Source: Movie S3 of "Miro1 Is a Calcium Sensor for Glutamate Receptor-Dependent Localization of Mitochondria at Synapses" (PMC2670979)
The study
The authors use live confocal imaging of cultured rat hippocampal neurons to ask how mitochondrial transport along dendrites is controlled, and what the mitochondrial protein Miro1, calcium and glutamate receptors have to do with it.

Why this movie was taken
It accompanies films of mitochondria in glutamate-treated neurons and looks at a different cargo. Neuronal processes were transfected with synaptophysin-GFP, which labels vesicles; shown in greyscale, bright spots are GFP signal. The frame is one narrow strip along a process. The same treatment elsewhere in the paper is 30 µM glutamate with 1 µM glycine. The file opens with a card reading 'Synaptophysin GFP, Before Glutamate', with a 5 µm scale bar. Images were taken every 5 s in two periods, −3 to −1 min and 10 to 12 min relative to glutamate, so there is a gap in time between the two parts. Where the second part begins in the file, and whether frames are repeated, is not known.

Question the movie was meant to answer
How do the synaptophysin-GFP-labelled vesicles behave before and after glutamate treatment?

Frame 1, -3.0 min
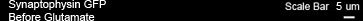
The system is a process of a cultured rat hippocampal neuron, carrying vesicles tagged with synaptophysin-GFP. Synaptophysin is a membrane protein of synaptic vesicles and their precursors, so its GFP signal can report both travelling carriers and vesicles held in clusters. From other work, kinesins, notably the kinesin-3 motors KIF1A and KIF1Bβ, carry these precursors toward microtubule plus ends, and dynein carries them back; individual carriers run, pause and reverse, typically at around a micrometre per second. Mitochondria share the same microtubules but are coupled to kinesin-1 largely through Miro1, whose EF-hands bind calcium, and the TRAK/Milton adaptors.

That difference makes the vesicles a useful comparison. Glutamate with glycine opens NMDA receptors and raises calcium in the neuron. If calcium acts through Miro1, mitochondria should stop while vesicles keep moving; if it damages microtubules, depletes ATP or disables motors generally, the vesicles should stall too. With images 5 s apart, a fast carrier could move several micrometres between frames.

The neuron is in its baseline period, before glutamate, but this frame is only the title card and shows no process or vesicles. Resting motility therefore cannot be judged yet, and the next frames must supply that reference.

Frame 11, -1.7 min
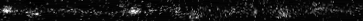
The neuron, probably still in its resting baseline, holds its synaptophysin-GFP unevenly along the process. Two strong accumulations and several weaker, more diffuse ones are joined by a faint thread of signal. By the title card's scale bar, the strong accumulations are a few micrometres across. A single synaptic vesicle is only about 40 nm wide and would appear as a diffraction-limited spot, so each accumulation probably contains many vesicles, either pooled at presynaptic sites or paused together in transit. The faint signal between them may come from individual carriers on microtubules, or from synaptophysin spread through the plasma membrane after vesicle fusion; the grainy signal cannot separate these.

This is the first view of the process, so no vesicle can yet be called moving or stationary. The brightest accumulations offer landmarks: held pools should stay in place, while motor-driven carriers should shift or leave within a few 5 s intervals.

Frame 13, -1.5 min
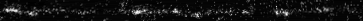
The neuron holds most of its synaptophysin-GFP in place over these roughly 10 s, while a smaller share may be shifting at the edges of the pools. Both strong accumulations persist, which fits vesicles held as a cluster, in other systems by synapsin and actin, better than a group of carriers in transit.

In the last step, both accumulations stretch along the process in the same direction, by less than their own length. Weaker patches nearby do not shift equally, so drift of the whole process is an unlikely sole cause. Motors may be pulling some vesicles out of each pool, or carriers may be joining from that side. However, no separate spot can be followed away from either pool, so this is a guess.

Between the pools, a weaker patch condenses into a compact spot, and a more distant one resolves into two. Carriers gathering could do this, but so could a small focus change in so grainy a signal.

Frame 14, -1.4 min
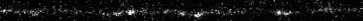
The resting neuron now shows clear movement of synaptophysin-GFP cargo along the process. Over this single interval, the middle strong accumulation reverses the small stretch seen just before and steps back by roughly half its own length, with a weaker patch now lying just ahead of it. The other strong accumulation nearly vanishes from its place, leaving weaker signal further along in the same direction, at the end of the imaged segment, so it has probably been carried partly out of view. This weakens my earlier reading of both as held pools: they are more likely groups of carriers moving together, first tugged one way and then the other.

Drift of the process cannot easily explain this, because the distant paired cluster and the spot beyond the middle accumulation stay in place. That spot brightens while a weaker neighbour appears to shift toward it, opposite to the main movement, perhaps delivering vesicles. Opposing movement would fit kinesin and dynein working on the same tracks, but identities in this grainy signal are uncertain. Some cargo therefore travels at rest while some stays held.

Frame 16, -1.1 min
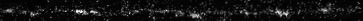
The resting neuron carries the middle accumulation further along the process in the direction it was already heading. It advances only slightly at first, spreading out as it does, then jumps several times farther and arrives as two bright spots. Little signal stays at its old position. This fits motor-driven transport that slows or pauses and then runs, and supports my reading of it as travelling cargo. The two spots keep roughly their earlier spacing, so they may be two carriers, or groups of carriers, moving in step, although intermediate positions were not seen. Which motor pulls them is unknown, because the process's orientation is not given.

Meanwhile, the distant paired cluster and the pool beyond the starting point hold their places, so the whole process is not drifting. These are probably vesicles held at fixed sites. A weak new patch between them could be another carrier, but it cannot be traced back. This long run, alongside stationary pools, gives a baseline for comparison after glutamate.

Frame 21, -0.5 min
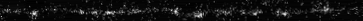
The resting neuron breaks up the travelling synaptophysin-GFP group after its long run. The two spots first give way to one compact accumulation at the leading position, as if the trailing carriers had caught up. By the next image it has scattered into weaker spots, some farther back along the process. This weakens my reading of two groups moving in step. Probably the carriers separated, some reversing as dynein and kinesin alternate; spread out, they would look dimmer. Loss of focus could explain the dimming, but not easily the new spots behind.

Motion then slows, with weak patches persisting there. The pool beyond the run's starting point and several weaker sites hold their places, which supports tethered vesicles. Elsewhere, the distant cluster's two spots condense into one. In the same step the patch I could not trace roughly doubles its signal, then fades again over the next two images. Carriers may have gathered briefly at both sites, but no path was seen. A small spot also reappears beside the nearer pool, where one stood before its apparent shift, and stays. Baseline transport is therefore intermittent, so a brief pause after glutamate would not by itself show a block.

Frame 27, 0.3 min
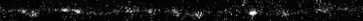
The neuron keeps rearranging synaptophysin-GFP cargo locally. In one pool, the signal stretches and separates into two patches about 5 µm apart, then draws back into a single compact, much brighter accumulation near its starting place, while little remains where the outlying patch had been. The regrouped accumulation holds about as much signal as the two patches together, so focus need not be invoked. This fits carriers leaving on a short excursion, then reversing and regrouping, as opposing kinesin and dynein activity could produce.

As the patches regroup, the distant cluster loses about half its signal in one step and stays weak, so it too has probably released carriers, though where they went is not clear. Farther along the process in the other direction, a weaker group probably advances stepwise, ending as a pair of brighter spots, though individual identities are uncertain. Several other sites hold position, consistent with tethered vesicles.

The time labels fall in the unimaged gap, so they cannot show that glutamate has been added. No abrupt rearrangement marks the switch either, so this motility cannot yet be assigned to before or after treatment.

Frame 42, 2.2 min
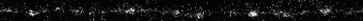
The neuron now keeps most of its synaptophysin-GFP at fixed sites, and long runs like the earlier one are not evident. The brightest accumulation changes outline but stays put through every image, as do several weaker pools on both sides of it. A site that holds its place while its edges fluctuate fits vesicles tethered as a cluster, with perhaps a few exchanging at the margins.

The pair of spots that ended the earlier stepwise advance behaves differently. The outer one fades at once and only flickers afterwards, while the inner one dims but keeps its place as a weak pool. The brightest pool keeps its signal, so bleaching alone is unlikely; many carriers probably dispersed while others stayed at the inner site.

Early on, a weak patch beside the earlier long run's starting point approaches the pool there by roughly 3 to 4 µm per image and merges with it, moving in the direction of that run. At about 0.7 µm/s, if images are 5 s apart, this fits motor-driven cargo joining a held pool.

Transport therefore looks quieter, but baseline motion also paused, and the unknown switch point prevents attributing this to glutamate.

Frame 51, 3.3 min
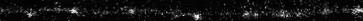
The neuron mobilises the vesicles in its brightest accumulation after a long pause. The accumulation holds its place through most of the interval, then nearly all its signal shifts as a compact group by about 6 µm, up to twice its own length. By the next image most of that signal is back at the starting site, where it then loosens into two weaker spots. This corrects my last note: much of the signal was probably paused carriers rather than a tethered cluster. Neighbouring pools stay put, so drift is unlikely. Motors probably carried the group out and back, as in the excursion seen earlier, and it then began to break up.

Elsewhere, two small patches converge into one brighter spot, as if carriers regrouped. A held pool suddenly brightens, and strong signal appears at the end of the segment. Carriers may have arrived at both places, but I cannot trace their routes.

Vesicle transport can therefore restart after a pause. If this is after glutamate, it would argue against general motor failure, but the switch point remains unknown.

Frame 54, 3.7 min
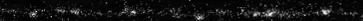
The neuron is actively moving synaptophysin-GFP cargo in the part of the process near the segment's end, while most other sites hold still. The strong signal at that end nearly vanishes in one image interval as the weak neighbouring site becomes bright and compact, as if carriers ran inward over several times their own length and paused there. That weakens my idea that this end was simply receiving cargo; it was more likely a stop on the way.

Farther inward, a diffuse patch then condenses into a bright group, which next appears shifted about one body length onward, beside a second spot. In the step when this group forms, the brightened site loses about half of the signal it had just gained, so many of the carriers probably came from there, though no path was seen. Motors of one polarity probably drive these inward steps.

Elsewhere, pools fluctuate in outline without leaving, so drift cannot explain the movement. Motors clearly still work here, though whether glutamate is present remains unknown.

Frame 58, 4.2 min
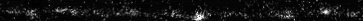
The neuron sends the synaptophysin-GFP cargo that was collecting near the segment's end on a further inward run, and a held pool apparently captures it. The paired group stays put for one image. It then disappears from its site as a compact bright spot appears several body lengths inward, and a weaker patch remains just behind the starting point. By the next image that spot is gone and the next pool inward has brightened; it is brighter still in the last image, without moving.

The steps share one direction, so motors of one polarity probably drove them, though the path between images was not seen. Other pools do not brighten together, which makes focus alone an unlikely cause. The carriers probably paused or were tethered among vesicles already there, as happens at presynaptic sites in other neurons.

The outermost bright pool keeps its place, so the process is not drifting. Long-range transport and local retention therefore coexist, but glutamate's presence remains unknown.

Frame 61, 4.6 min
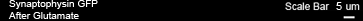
The neuron has been at rest throughout everything seen so far: the "After Glutamate" card appears only now, so all the earlier runs, pauses and regroupings belong to the baseline, and the minute labels do not track the treatment. My suggestions that these events might test motor function after glutamate should be dropped. The baseline's 50 different images, at 5 s each, would cover about 4 min rather than the stated 2, so speeds here are approximate.

In the last baseline images, the pool I thought had captured cargo spreads slightly inward, then falls back to the signal it had before the cargo came, as a compact bright spot appears about 40 µm farther inward. The spot carries about as much signal as the pool lost, so the same group probably paused among vesicles that stayed tethered, and then ran on. At 5 s per image the jump would be about 8 µm/s, far above the 1 to 3 µm/s usual for fast transport [PMC10527734], so unequal intervals or skipped images are possible. The outermost bright pool stays put.

The comparison now is whether such intermittent travel persists in the glutamate period, 10 to 12 min after addition.

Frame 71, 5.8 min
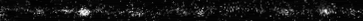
The neuron, now about 10 min into glutamate if this is the first image of the second period, still keeps its synaptophysin-GFP in discrete accumulations. Several lie within a few micrometres of baseline pools: the outermost bright pool, the former paired cluster, the two neighbouring middle pools and the weaker one toward the other end. Their shared spacing suggests that these are the same sites, so vesicles have probably stayed tethered there through the unimaged gap, as presynaptic pools would. Glutamate has therefore not spread the cargo evenly along the process, and no obvious fragmentation or string of swellings appears, as can occur in severe excitotoxic injury in other neurons. With signal this grainy, mild swelling could be missed.

The brightest group is different: it spans roughly 5 µm and sits near a site that was usually weak at baseline, so it probably holds many vesicles that arrived during the gap. Baseline groups that looked like this sometimes paused and then ran, so it may be waiting carriers. Motility under glutamate is still untested; the key sign will be whether any group leaves its place.

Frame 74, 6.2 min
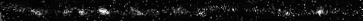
The neuron can still move synaptophysin-GFP cargo after about 10 min in glutamate. The brightest group first stretches along the process. By the next image a compact bright spot sits about one and a half group lengths further on, leaving a much weaker remnant behind. The spot then holds its new place, so this was a short run followed by a pause, as at baseline. It heads opposite to the long baseline runs, so transport in this direction also works. The group was probably a mixture: carriers that motors pulled away, and vesicles that stayed tethered or paused.

Most other pools, on both sides, keep their positions, so drift cannot explain the step. The distant bright group tightens and shifts only slightly, within its usual fluctuation.

At roughly 8 µm, the step in a single 5 s interval would be about 1.5 µm/s, plausible for kinesin-3 or dynein. Here, then, glutamate has not abolished vesicle motors, ATP supply or microtubule tracks. One run cannot show whether motility is reduced, and without mitochondria in view, selectivity through Miro1 remains untested here.

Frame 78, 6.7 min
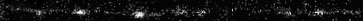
The neuron restarts the synaptophysin-GFP group that had paused after its short run, so vesicle transport continues in glutamate as a repeated run-and-pause cycle. The group holds its place for three images, creeps forward by about its own length, and then a compact bright spot appears two to three group lengths further on, where only a weak pool had been. Little signal remains behind, so most of the cargo probably left together. At roughly 12 µm, that last step in one 5 s interval would be over 2 µm/s, fast but possible for kinesin-3; the path was not imaged.

In the same final step, a weak patch behind the group disappears as its neighbour brightens, probably carriers moving in the same direction and joining it. The sites further along, including the distant bright group, stay put, so drift is unlikely. This second run strengthens the case that motors, tracks and ATP still support vesicle transport here, though not that its rate matches baseline.

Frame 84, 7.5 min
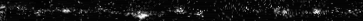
The neuron keeps transporting synaptophysin-GFP cargo in glutamate, now as a short step followed by dispersal and regrouping. The compact group beside the brightest accumulation, on the side of the nearer segment end, first holds still. In one interval it then moves toward that end by about its own length, leaving only a small remnant. Next it loosens into weak patches spread along the process, some lying back toward the brightest accumulation, before a compact spot re-forms slightly beyond the step's end. The carriers probably separated, some pausing or reversing as opposing motors alternated, and a subset regrouped, though weak signal prevents following individuals.

The brightest accumulation changes outline but stays in place, and the remaining pools also hold, so drift is unlikely. This resembles the break-up seen at baseline, so local motor switching also appears to persist. Signal at the nearer end strengthens in the last image, perhaps arriving cargo, but one image cannot show that.

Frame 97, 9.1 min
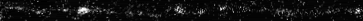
The neuron releases its brightest synaptophysin-GFP accumulation into another run, so large groups of vesicles can still leave a long-held site in glutamate. The accumulation keeps its place until the last image, changing only in outline. Then almost all its signal is gone, and a compact group with roughly three quarters of that signal appears some 26 µm nearer the closer segment end. This was probably paused cargo that motors re-engaged; a tethered pool would not be expected to empty so completely. Other pools hold position, so drift is unlikely. In a single 5 s step the jump would exceed 5 µm/s, too fast for usual motors, so skipped images or unequal intervals are possible.

Beyond the middle pools, a small spot creeps steadily toward them through the last eight images, covering about 9 µm at roughly 0.25 µm/s. This is the clearest movement here that can be followed image by image, and it could be slow transport with brief pauses.

Elsewhere, the compact spot that had regrouped toward the closer end disperses. The outermost baseline pool also empties over two images, as similar extra signal appears about 10 µm inward, so its carriers probably moved that way. Long pauses followed by runs therefore persist, as at baseline.

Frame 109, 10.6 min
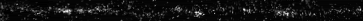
The neuron still moves synaptophysin-GFP cargo in both directions under glutamate. The small spot that had crept toward the middle pools first brightens and stays put. In one interval it vanishes as a similar spot appears about 18 µm farther out. That spot holds for several images, then disappears as signal builds up part of the way back. This is probably one carrier group that ran, paused and reversed, as alternating opposing motors could produce. The weak signal that precedes the return spot could instead mean a separate group arrived.

Meanwhile, nearly all of the large group that had just arrived steps on by about 7 µm toward the closer end. In the next image close to half of its signal is back at the site it had left, and the two sites then stay side by side as weaker patches. The group was therefore a loose set of carriers, some of which probably reversed.

The pools on both sides keep their places, arguing against drift, but one of the two middle pools and the weak pool nearest the closer end dim while their neighbours do not. Some vesicles may have left them, though no departure was seen. Vesicle motility therefore continues with pauses.

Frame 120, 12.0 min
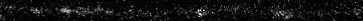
The neuron still shifts some synaptophysin-GFP cargo late in the glutamate period, while its larger pools hold their places. The compact spot beyond the middle pools vanishes from its site in one interval as a similar spot appears about 12 µm back toward the brightest group. A weaker middle pool dims in the same step, so its carriers could instead have moved outward to form that spot. The new spot then spreads outward, seems to draw back, and ends as diffuse signal, which would fit carriers separating and reversing as opposing motors alternate.

The brightest group and two other large pools stay put, arguing against drift. The patch beside the brightest group loosens without leaving. The weaker middle pool ends at about half its signal early in glutamate and the outermost site stays empty, while the neighbouring middle pool and the former paired cluster keep theirs. Uniform bleaching or a general focus change does not easily explain so uneven a loss, so some vesicles have probably been redistributed.

Vesicle movement thus persists alongside held pools, as at baseline. This argues against general failure of motors, tracks or energy supply here, but one process cannot exclude partial slowing, and calcium and Miro1 were not measured in it.

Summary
Hippocampal neurons move synaptophysin-bearing vesicles along microtubules, from other work mainly with kinesin-3 outward and dynein back, and hold others at fixed sites. The labels do not track treatment: the "After Glutamate" card appears near label 4.6 min, so labels −1.7 to about 4.6 are baseline and later ones are glutamate. Each part has 50 different images, about 4 min at 5 s rather than the stated 2, so speeds are approximate.

At baseline, cargo accumulations ran (−1.4 to −1.1), scattered (−0.5), regrouped (0.3) and paused (2.2). After an out-and-back excursion (3.3), a group of nearly constant signal probably ran inward from the segment's end in stops and starts, over more than 100 µm (3.3 to 4.6). Several pools held position throughout, and most reappear at matching sites after glutamate (5.8). In glutamate, the brightest group stepped onward (6.2), ran again (6.7), paused for over a minute if images were 5 s apart, then probably ran back (9.1). A smaller spot crept slowly (9.1), then ran out and probably back (10.6). Smaller shifts continued to 12.0. Stationary neighbours rule out simple drift, although identities across single intervals are often inferred.

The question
Vesicles keep moving after glutamate, with the same mixture of runs, pauses, regrouping and stationary pools, and in both directions. Large relocations within one interval were about as common before and after (15 and 13 of 49 intervals, or 9 and 6 by a stricter criterion), so no large fall in motility is evident. One process cannot exclude a modest slowing, and several jumps are too fast for usual motors in 5 s. Labels −1.1 and 3.3 to 4.6 show baseline travel; 6.2, 6.7 and 9.1 give the best evidence in glutamate. General failure of motors, tracks or energy supply is therefore unlikely here. In the study's companion film of mitochondria, one runs along the dendrite before glutamate and none does afterwards. Together these fit a selective effect on mitochondria through calcium and Miro1, but neither mitochondria nor calcium is shown here.

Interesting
Vesicles often appear to travel and pause as groups, then split and rejoin (−1.1 to 0.3, 7.5, 10.6). Carriers may share local cues or pause at common sites. I am moderately sure of the regrouping, less of its cause. Faster imaging with sparse photoactivation would follow individual carriers.

Two kinds of pool may share this process. Some sites keep their vesicles across the gap, and passing cargo can pause in one and leave it at its former level (4.2 to 4.6), while other bright accumulations empty suddenly (3.3, 9.1). The first may be tethered presynaptic pools, the second paused cargo. I am fairly sure of the difference in behaviour, not of the mechanism. Co-imaging synapsin or bassoon with microtubule plus ends, then perturbing synapsin or KIF1A, could separate the two.

By 12.0 some held pools have dimmed or emptied while neighbours keep their signal. Uniform bleaching or defocus explains this poorly; glutamate could loosen some clusters or drive fusion, but ordinary turnover could do the same, so confidence is low. Synaptophysin-pHluorin, an untreated time control and an NMDA receptor blocker would test this.

